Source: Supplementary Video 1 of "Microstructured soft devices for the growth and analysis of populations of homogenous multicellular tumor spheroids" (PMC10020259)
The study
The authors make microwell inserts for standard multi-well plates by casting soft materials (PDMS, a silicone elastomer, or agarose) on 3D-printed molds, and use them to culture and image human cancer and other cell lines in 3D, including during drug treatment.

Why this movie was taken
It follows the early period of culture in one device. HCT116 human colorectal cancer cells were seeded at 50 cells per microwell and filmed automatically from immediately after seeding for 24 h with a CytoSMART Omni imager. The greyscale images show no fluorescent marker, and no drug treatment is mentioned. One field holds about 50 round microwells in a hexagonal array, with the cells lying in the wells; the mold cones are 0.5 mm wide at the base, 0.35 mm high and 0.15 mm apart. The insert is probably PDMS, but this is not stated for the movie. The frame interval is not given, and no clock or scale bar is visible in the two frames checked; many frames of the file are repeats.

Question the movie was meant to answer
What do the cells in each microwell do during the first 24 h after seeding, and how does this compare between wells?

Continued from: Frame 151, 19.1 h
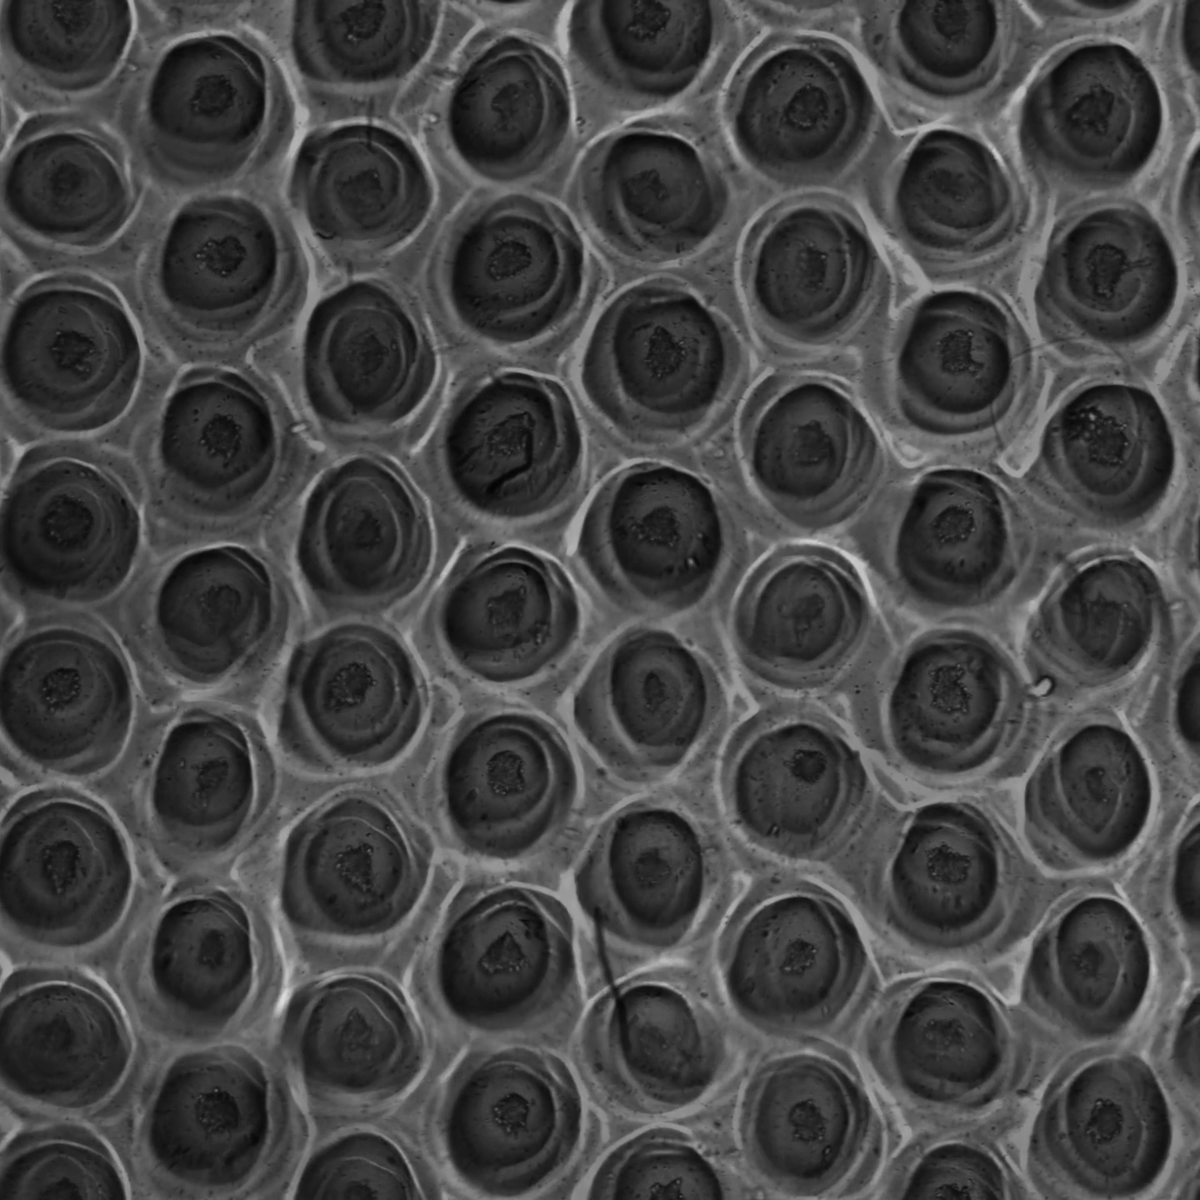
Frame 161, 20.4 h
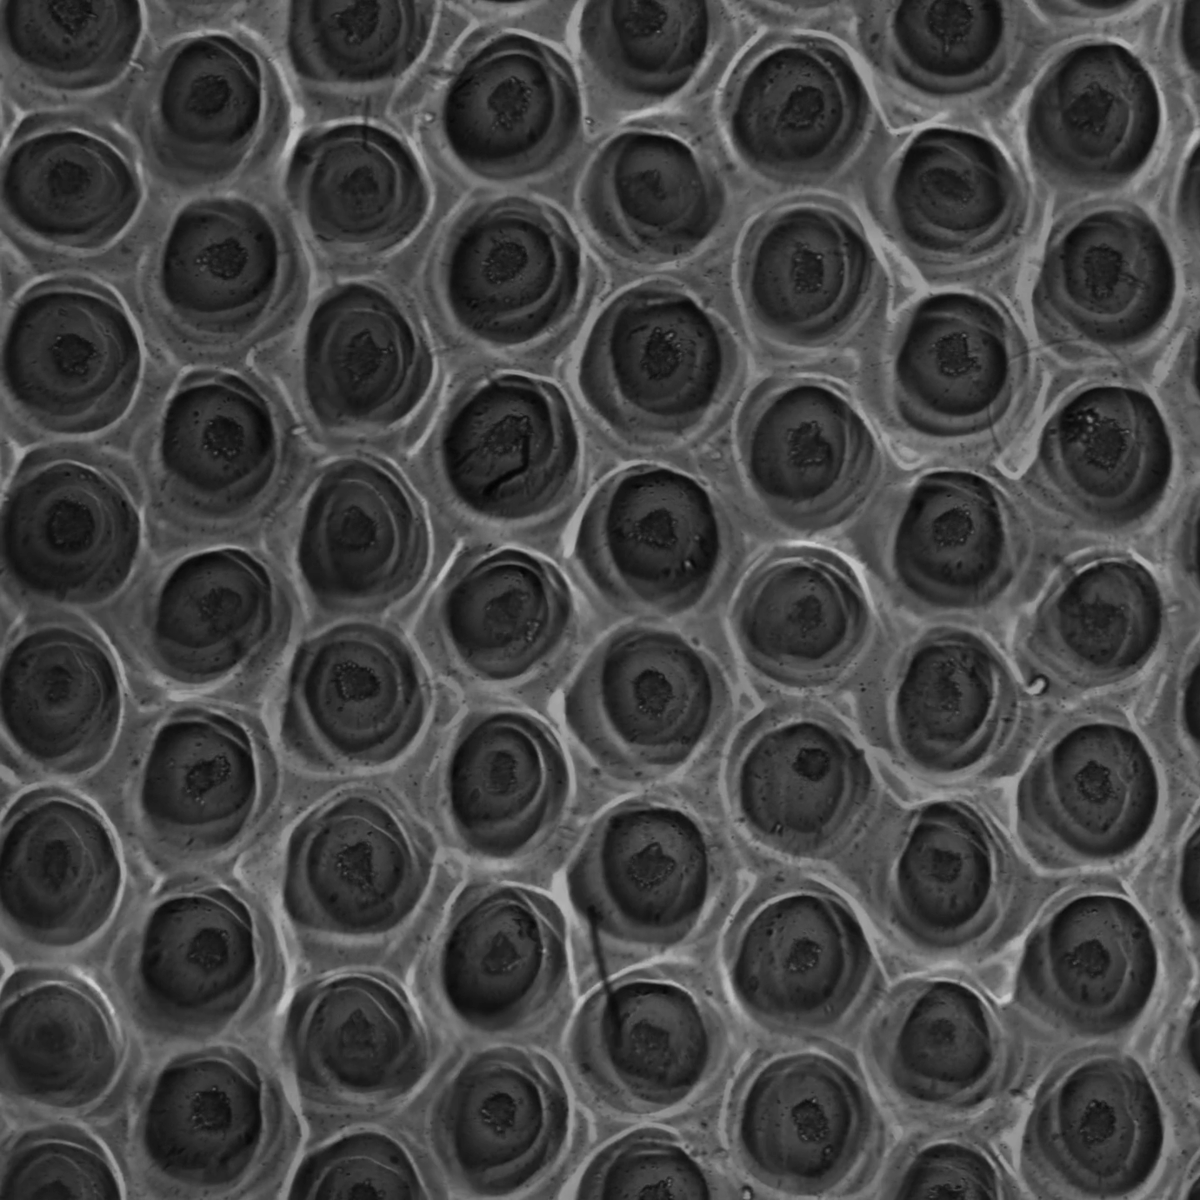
The HCT116 clusters are still remodelling within intact groups, and a few become denser and blunter without the array rounding up together. In one upper central well, an elongated cluster with a slanted edge draws in to a darker, rounder patch by 20.4 h, while its well outline barely changes. Lower down, a slanted oval first turns crosswise by 19.8 h, then becomes a blunt wedge, with no obvious shedding. The off-centre cluster and the compact group below the hook hold their form, and the hook keeps its foot.

Turning and reshaping without scattering fits cadherin contacts that carry actomyosin tension yet still let cells trade neighbours; persistent corners suggest that tension is uneven or that some cells grip the floor. Several clusters that looked small and blurred at 19.1 h are broad and crisp again as their wells' outlines widen, supporting an optical cause for that shrinkage. Others fade in turn, including the lasting triangle, so its apparent narrowing cannot be trusted. Grains along most borders show that compaction is still partial.

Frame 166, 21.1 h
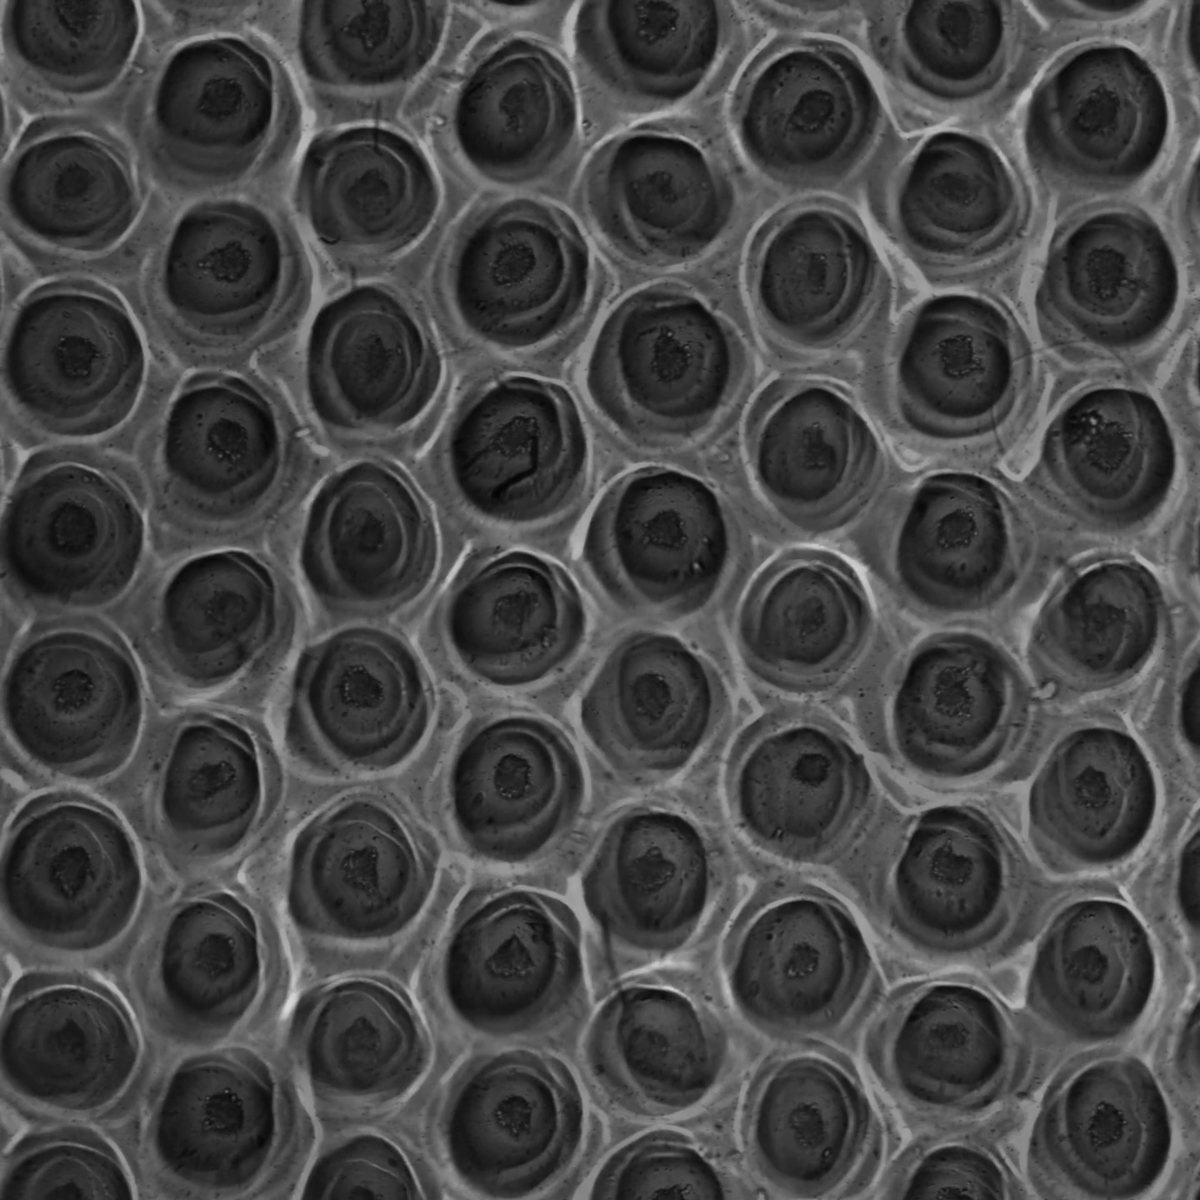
The HCT116 clusters mostly hold their shape over these 40 minutes, so cohesion is stable while rounding stays slow. The best candidate for real change is a blocky group in the lower half of the array: its projecting corner draws in, leaving a blunter, rounder patch while its well outline barely shifts. The cluster in the well diagonally below that group keeps its short tail, the off-centre cluster stays small and dark, and the hook keeps its foot.

The lasting triangle is crisp again, with all its corners, so its narrowing at 20.4 h was indeed optical. A shape held for hours suggests that contacts, probably cadherin junctions, keep cells together, but that actomyosin tension has not overcome their resistance to rearranging, or that edge cells grip the floor. Bright, rounded grains still line many borders; they could be loosely attached, dividing or dying cells, which unlabelled images cannot separate.

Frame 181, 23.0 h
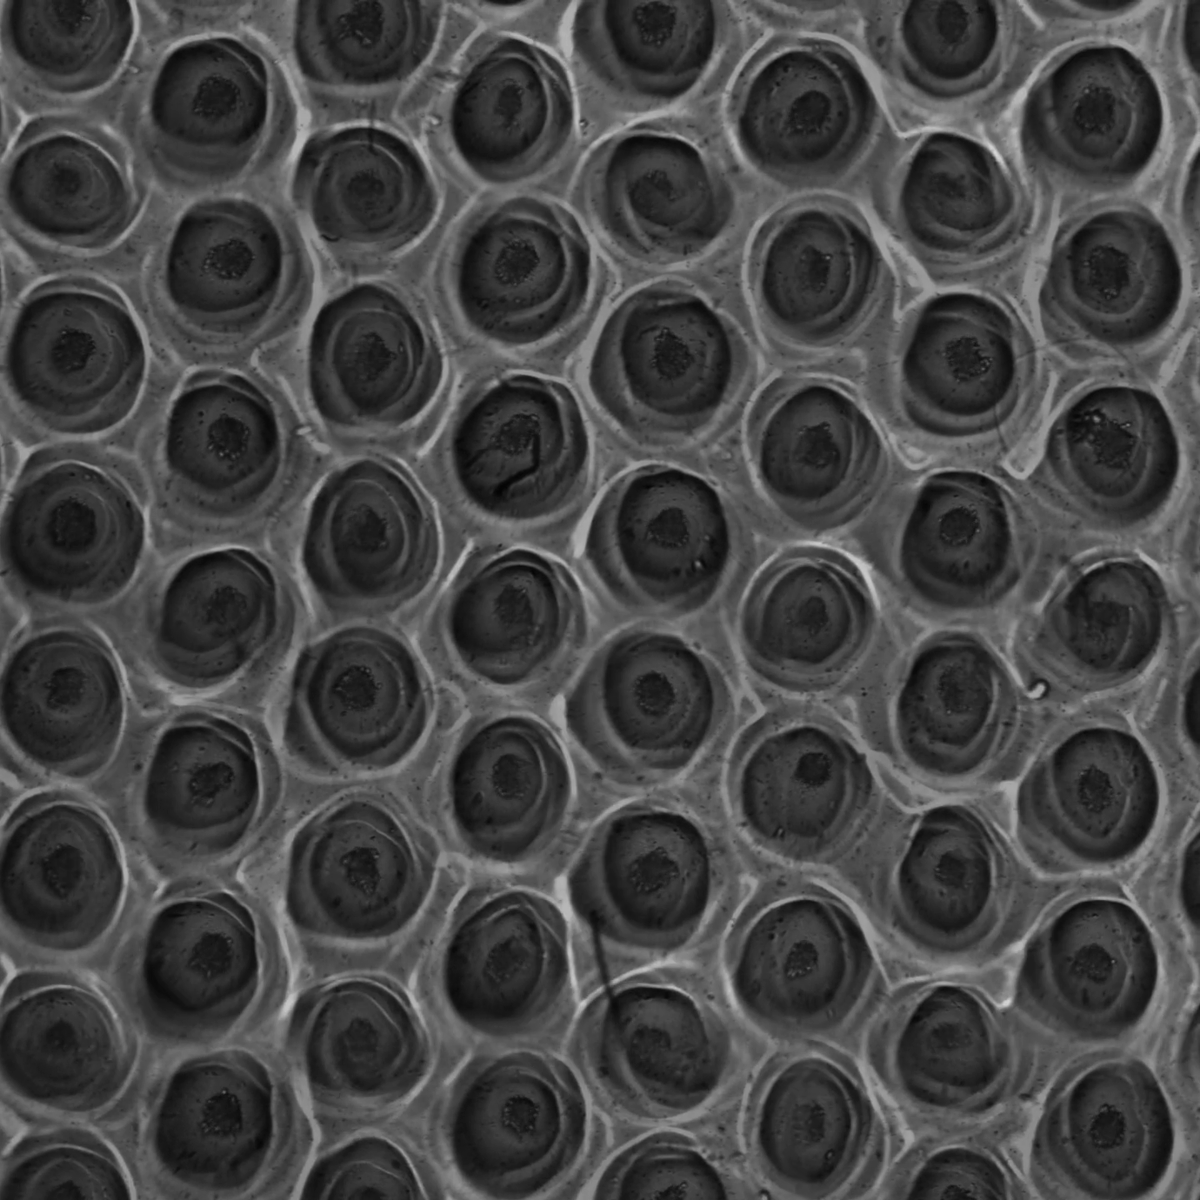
Several HCT116 clusters are losing the corners and side arms that had persisted for hours, so rounding is advancing in more wells, though still not in step. The hooked group changes most clearly: its foot, still extended at 21.6 h, draws in against the main body, and by 23.0 h only a short curl of bright grains and a shallow notch remain in a well whose outline is still wide. The lasting triangle fills out along one side by 22.3 h, so its apex looks blunter; its extra faintness at 23.0 h comes with a narrower outline and is probably optical. In the well below the triangle, an irregular group becomes rounder in a nearly unchanged well. The column beside the triangle stays ragged, and the off-centre cluster keeps its compact form.

A foot that holds for about six hours and then folds in argues against permanent anchoring. Cadherin contacts under actomyosin tension probably let edge cells slide inward as the group stays joined, although release of floor attachments could contribute. Bright grains still rim many clusters, so these are cohesive but incompletely smoothed aggregates. Their sizes show no clear array-wide growth or shrinkage, which does not exclude division, since compaction could offset added cells.

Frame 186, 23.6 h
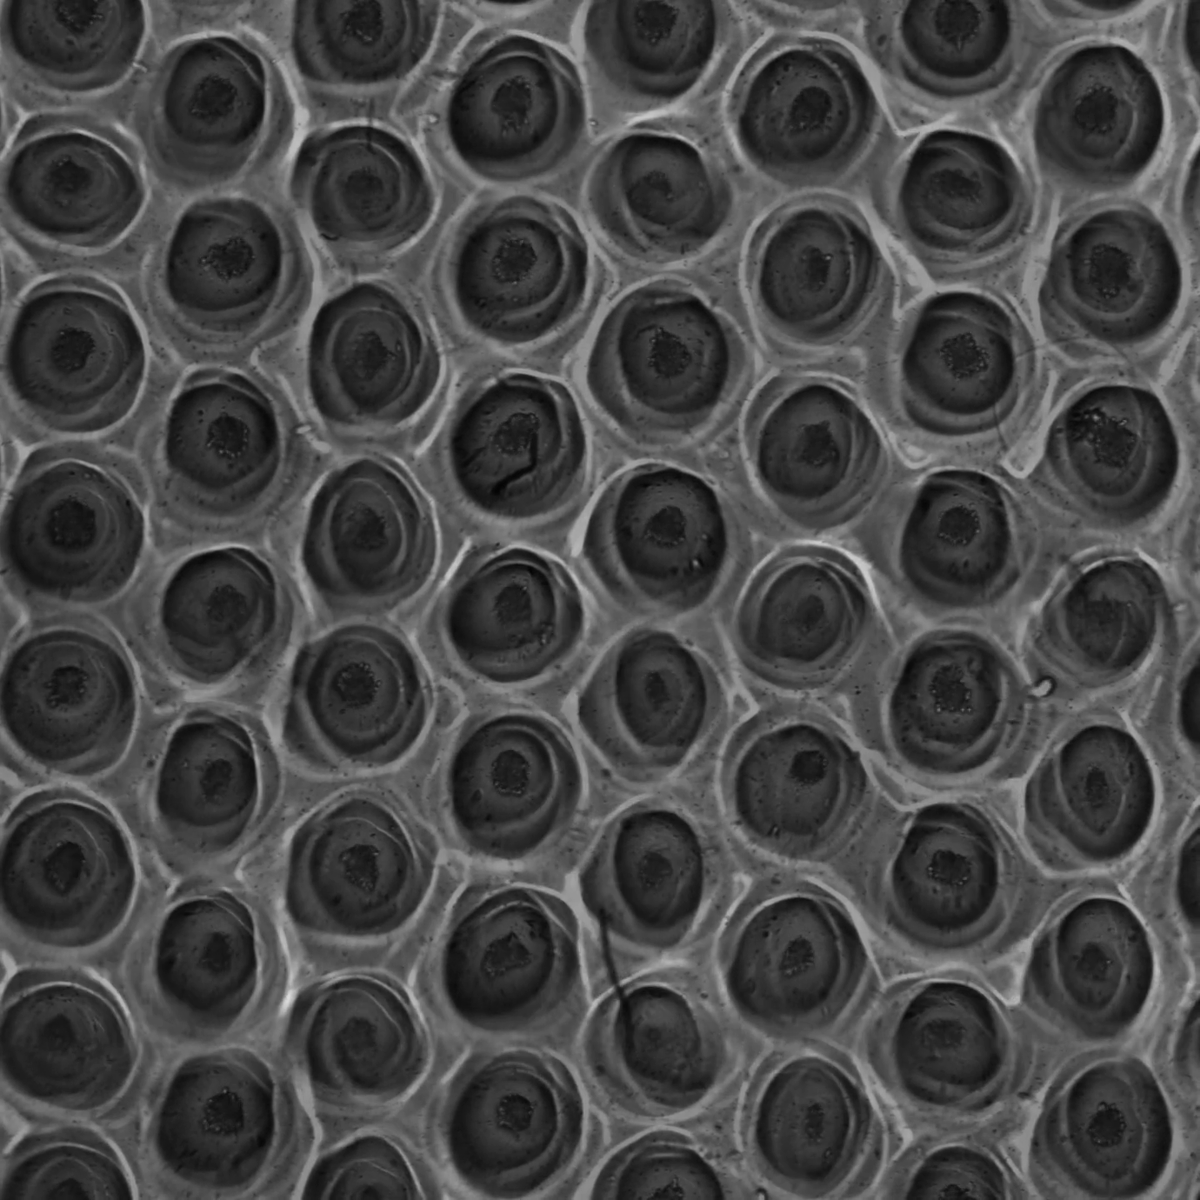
The HCT116 clusters remain cohesive near the end of the day, and the former hook finishes closing: its last curl and notch disappear by 23.6 h, leaving a nearly round group rimmed with bright grains in a well whose outline has hardly changed. Most others show little clear remodelling in this last 40 minutes. The ragged column keeps its pointed lower end, the off-centre cluster stays dark and compact, and a rounded group in a nearly unchanged well keeps its rim of grains. Beside the column, the lasting triangle is crisp again as its well outline widens. The side that filled out by 22.3 h is still full, but one corner persists, so its blunting was partly real and partly optical. A two-lobed group now looks oval, but its well has narrowed, so its rounding cannot be trusted.

Cadherin contacts under actomyosin tension probably hold these aggregates together, and the closed notch shows that a corner kept for hours can still be absorbed; others may resist because cells rearrange slowly or grip the floor. Over the day, the wells have moved from loose patches to joined groups, but at different rates; smooth spheroids would need further compaction. Growth cannot be judged from these outlines.

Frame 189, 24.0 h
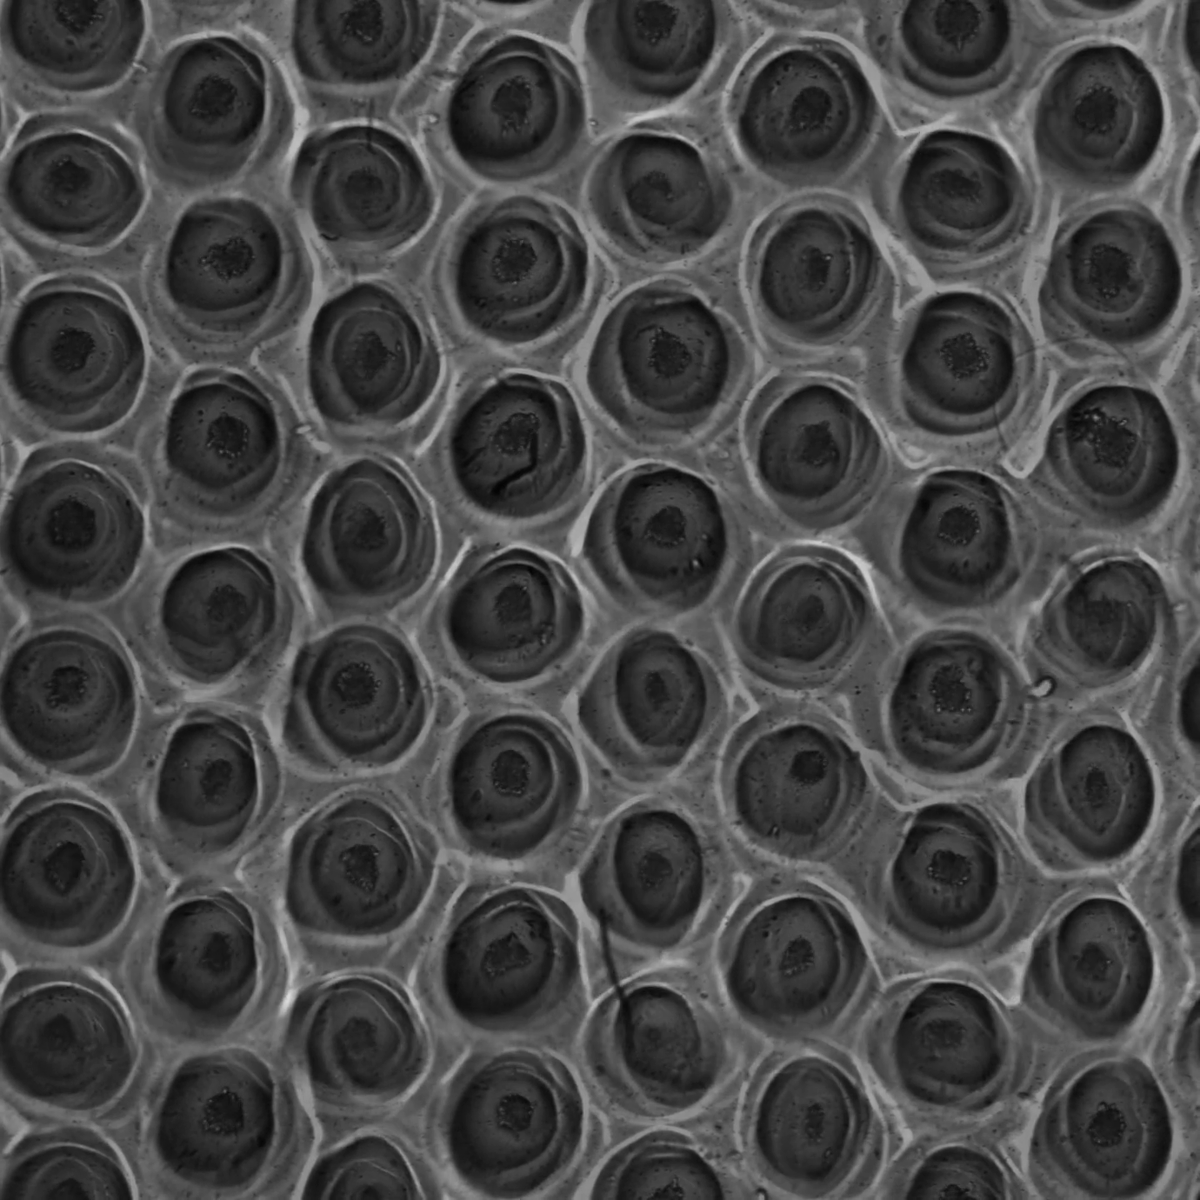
The HCT116 clusters show no visible change from 23.6 to 24.0 h because this is the 23.6 h image repeated; even the well outlines, which flickered throughout the film, match. It says nothing about whether the cells have stopped moving.

The film therefore ends with cohesive but incompletely rounded aggregates. Most wells hold one main cluster, but neighbours of the same age differ: some, including the former hook, are nearly round with a rim of bright grains, while others keep corners, a pointed end or a ragged side. Such variety fits cells that are joined, probably by cadherin contacts, but still resist full rounding by actomyosin tension. Starting geometry, cell number and local grip on the floor could each contribute, and this film cannot separate them. The rim grains may be loosely attached, dividing or dying cells. Whether these aggregates go on to become smooth spheroids lies beyond this recording.

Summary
HCT116 cells confined in a small well have mainly one another to hold. In other lines, spheroids form by aggregation and then compaction, needing cadherin contacts and actin (PMC6361217); in HCT116, P-cadherin and α-catenin are required and E-cadherin is not (PMC5773514). This movie shows the shape changes but not those molecules. At 0.0 h each well held a loose patch of separate rounded cells. Patches drew in slightly over the first 2–3 h and their grains lost brightness. Between about 3 and 9.6 h cells mostly changed neighbours, making gaps, arms and branches, with little further net shrinkage. From 9.6 to 16.0 h most wells tightened together, even though single groups still sent arms out and reversed. By 16.0 h all 22 of the clearest wells covered less floor than at 0.6 h, by about a quarter in a typical well. After that footprints stayed level, while the clusters grew darker relative to the floor and corners were absorbed well by well; the hooked group, notched since about 14.7 h, closed only at 23.6 h. The aggregates were still incompletely rounded at the end.

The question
The movie answers in large part. Cells in almost every well that can be judged go from a loose patch, through a ragged cluster, to one denser aggregate. The common course is a small early gathering, hours of reshuffling, a shared contraction at about 10–16 h, then darkening without further shrinkage. Wells differ in timing and final form: one well drew in by about 5 h, the off-centre cluster was small and rounded by 16.0 h, and others kept corners or ragged sides to the end; final footprints in the clear wells span almost twofold. Fine ranking is unsafe, because clusters fade or narrow as their wells' apparent outlines shift, images are about 40 min apart, and the 24.0 h frame repeats 23.6 h. Cell number, division, death and adhesion cannot be read here, nor whether smooth spheroids follow.

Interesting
First, bright grains persist around dark cores at 19.1 and 24.0 h. They could be dividing, dying or weakly adherent cells. In other HCT116 cultures, rounded cells left at the spheroid border after four days gave rise to sublines lacking P-cadherin (PMC5773514). I am fairly sure of the pattern, not its cause; P-cadherin, phospho-histone H3 and viability staining would separate these.

Second, the off-centre cluster compacts early, beside its wall, and ends unusually smooth. Wall geometry may help gather cells. Its early grains look about as numerous as in other wells, which argues weakly against it simply holding fewer cells. With one clear example, confidence is low; counting nuclei and seeding fixed numbers in wells of varied slope would test it.

Third, patches open into branches before closing, yet most wells end with one main cluster rather than several. Links may span the patch before tension grows strong enough to tear it. Confidence is moderate for the sequence, low for the mechanism. If so, blocking P-cadherin or α-catenin should leave loose patches while blocking E-cadherin should matter little, inhibiting myosin should leave the patches branched, and seeding fewer cells should yield several clusters.

